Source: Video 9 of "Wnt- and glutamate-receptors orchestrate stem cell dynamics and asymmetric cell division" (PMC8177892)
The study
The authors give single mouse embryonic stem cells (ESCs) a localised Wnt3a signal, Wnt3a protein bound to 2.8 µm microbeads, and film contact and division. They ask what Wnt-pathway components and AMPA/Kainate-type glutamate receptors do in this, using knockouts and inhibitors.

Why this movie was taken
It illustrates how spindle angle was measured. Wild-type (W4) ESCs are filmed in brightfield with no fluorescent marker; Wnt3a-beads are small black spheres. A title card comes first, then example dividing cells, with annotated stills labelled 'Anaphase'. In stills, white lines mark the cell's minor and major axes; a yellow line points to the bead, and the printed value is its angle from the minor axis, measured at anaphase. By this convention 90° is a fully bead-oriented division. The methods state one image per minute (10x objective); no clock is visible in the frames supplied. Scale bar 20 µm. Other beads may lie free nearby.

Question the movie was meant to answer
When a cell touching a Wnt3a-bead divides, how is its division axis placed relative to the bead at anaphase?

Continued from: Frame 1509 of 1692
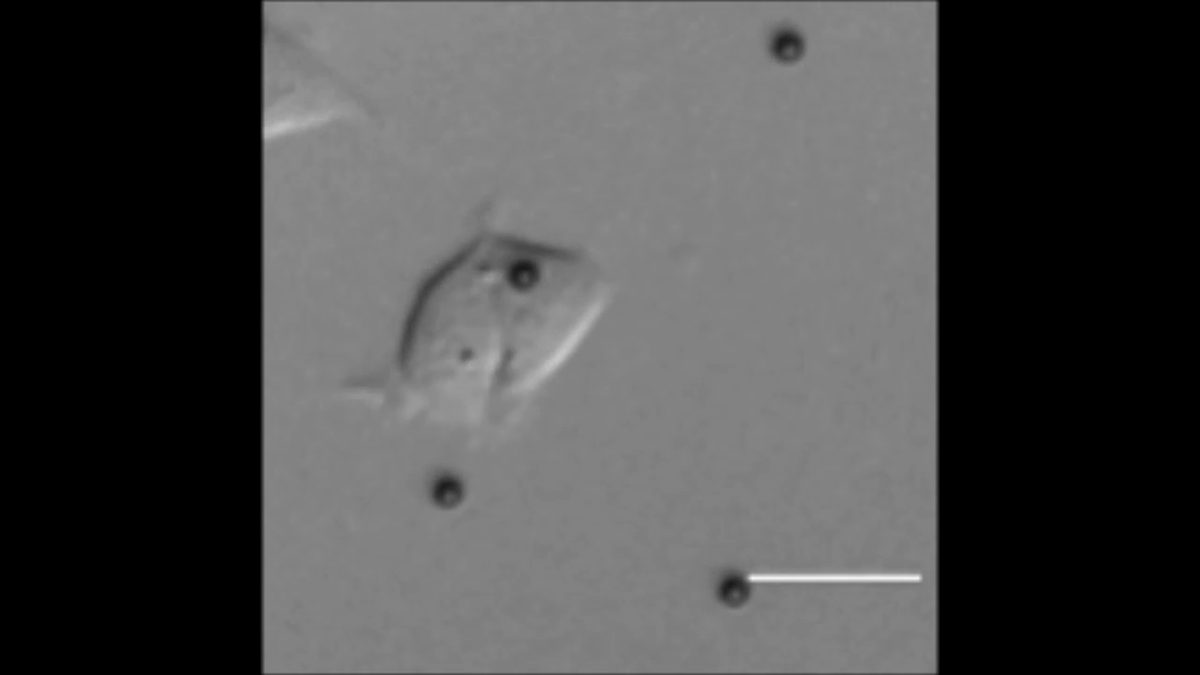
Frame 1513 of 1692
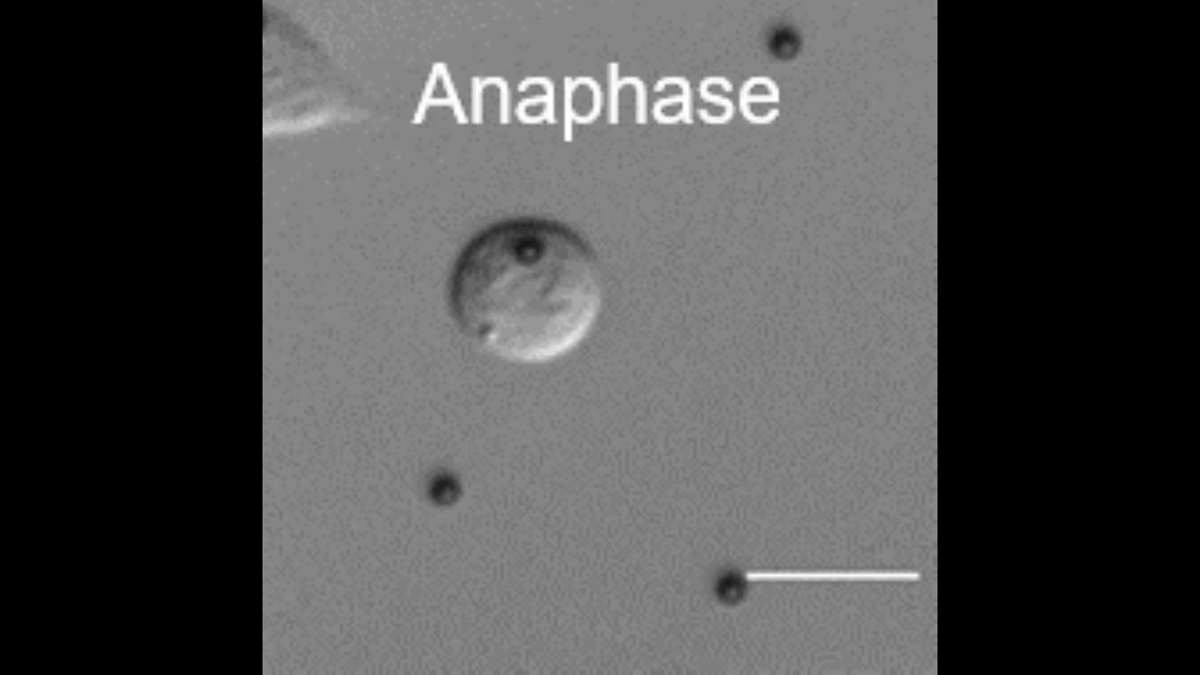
The movie steps back to the third stem cell before its daughters formed, at the point the authors score as anaphase; the spread sisters have not re-rounded. This is the last round image before the cell elongated, about a minute earlier. The cell is a smooth ball about 17 µm across with no furrow. It is only a few per cent wider across the direction to the Wnt3a-bead than along it, which suits a side-on spindle but is too slight to prove one. Faint oblique bands inside could be chromosomes or spindle-excluded cytoplasm, but unlabelled brightfield cannot separate them, and no axes are drawn yet.

The bead lies over the cell, a little over halfway from centre to edge, with the small granule far round the opposite flank. The elongation that followed ran almost at right angles to the bead's direction, with the bead about 2 µm from the mid-plane. The bead was therefore close to the division plane here and reached its place about 6 µm from the furrow by moving off the equator, or by the cell turning beneath it, during cytokinesis. That counts against equatorial cortical flow holding it at the furrow, and suggests its one-sided inheritance was decided late rather than by spindle angle.

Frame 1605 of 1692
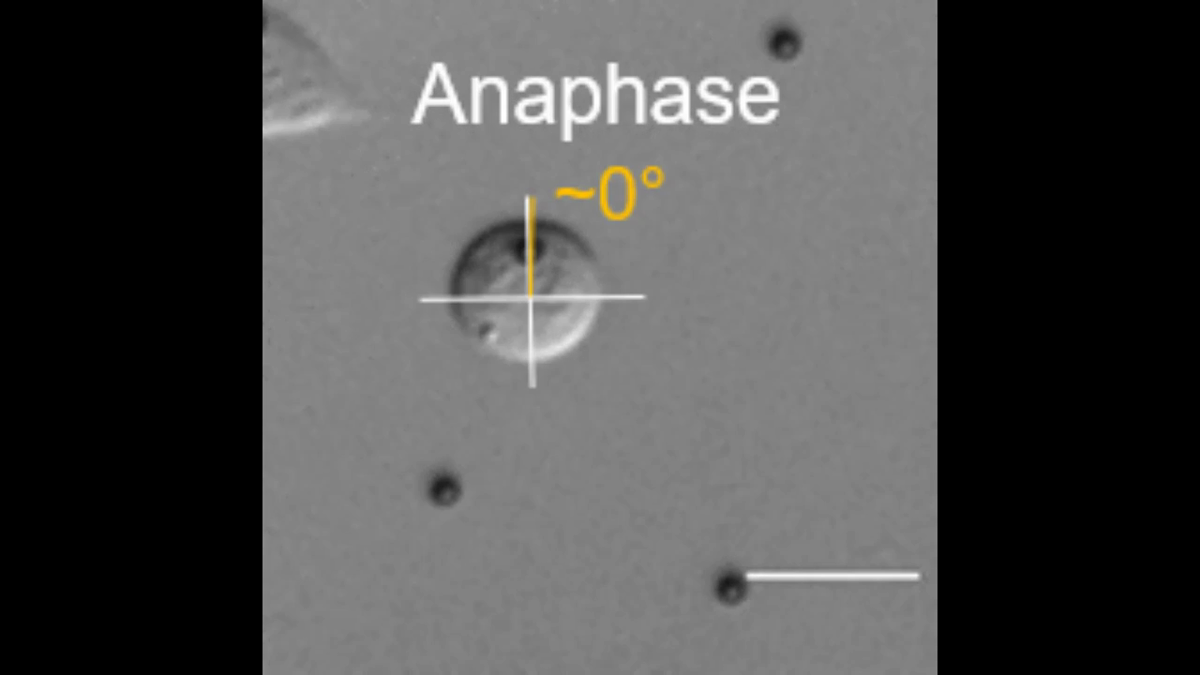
The third stem cell stays frozen at the authors' anaphase, so nothing new unfolds. The drawn minor axis passes within about 10° of the Wnt3a-bead, giving the printed ~0°. Both spindle poles should therefore be about equally far from the Wnt contact, and a furrow following this axis would cut through or beside the bead.

The drawn axis is well supported: although the outline is nearly circular, the cell elongated a minute later within a few degrees of it, and the furrow formed beside the bead. The faint internal bands lie oblique to both lines and did not predict that cleavage, so they are a poor guide to the chromosomes. The bead nevertheless ended about 6 µm inside one daughter, so it probably slid along the cortex, or the dividing cell turned, while the furrow closed.

All three example cells gave the bead to one daughter, at about 90°, 45° and 0°. One-sided Wnt inheritance therefore does not require a bead-facing spindle, although three chosen cells cannot show how often ESCs align.

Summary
Each embryonic stem cell meets Wnt3a at one small bead, so any Wnt signal is local. In other work, cortical motors pull on astral microtubules to turn the spindle, and the furrow forms across it. Three examples, announced as ~90°, ~45° and ~0°, follow one sequence. Spread interphase cells (frames 241, 757, 1269) withdrew their processes and rounded to about 17 µm, probably by releasing adhesions and raising cortical tension. They stayed round for about 13–16 images, then elongated within one image and split into two similar-sized daughters (by frames 441, 957, 1469), one carrying the bead. The daughters respread (frames 485, 997, 1509): the first two pairs moved apart, while the third kept a broad shared boundary. Beads shifted on the cells before and after division. The scored anaphase stills (frames 601, 1089, 1605) step back to the last round image before elongation. Each acquired image is held for about 3.75 file frames, so each clip has about 65 images, roughly an hour at the stated one image per minute; frozen stills and cards add no time.

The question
The movie answers this partly. At scored anaphase, the cell can place its division axis toward the Wnt3a-bead (~90°, frame 601), obliquely (~45°, frame 1089) or side-on (~0°, frame 1605). Contact with a bead therefore does not force one orientation. The scored cells are nearly circular, but each elongated about a minute later within about 10° of its drawn axis, which supports the scoring. On that elongation axis the bead lay about 70°, 45° and 20° from the division plane, so the ranking holds even though the extremes soften. Chromosomes are unlabelled and angles are projected. Three chosen examples, without control beads, cannot show how often ESCs align or whether Wnt causes alignment. In HeLa cells, Wnt3a-beads orient the spindle and BSA-coated beads do not (PMC12660846).

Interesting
1. One daughter kept the bead in all three divisions, even the ~0° one. There the bead was about 2 µm from the mid-plane as the cell elongated, then moved about 6 µm from the furrow (frames 1469, 1605). Wnt inheritance may be settled partly by late cortical or cell movement. The one-sided outcome is clear; the mechanism is uncertain. Labelled membrane, chromosomes and furrow, imaged in 3D, would test it.

2. The third cell's bead moved about 35° on the rounded cell while a granule shifted about 20° the other way, and the daughters lay within about 15° of the interphase axis (frames 1269–1469). In the first cell, a plate-like band lay about 45° from the bead roughly nine minutes before the scored image, so its spindle may have turned late. Bead movement, adhesion memory and spindle turning may all shape the measured angle. Confidence is moderate for bead movement, low for the rest. Micropatterned adhesion, spindle labels and Wnt3a versus inactive beads would separate these influences.

3. The bead-free daughter's body flattened first in pairs two and three (frames 997, 1509), but not clearly in pair one, and in pair two the bead daughter put out its first fan no later than its sister. Local Wnt, bead load or uneven adhesion could delay flattening. Confidence is low. Many pairs with control beads and adhesion reporters would test this.

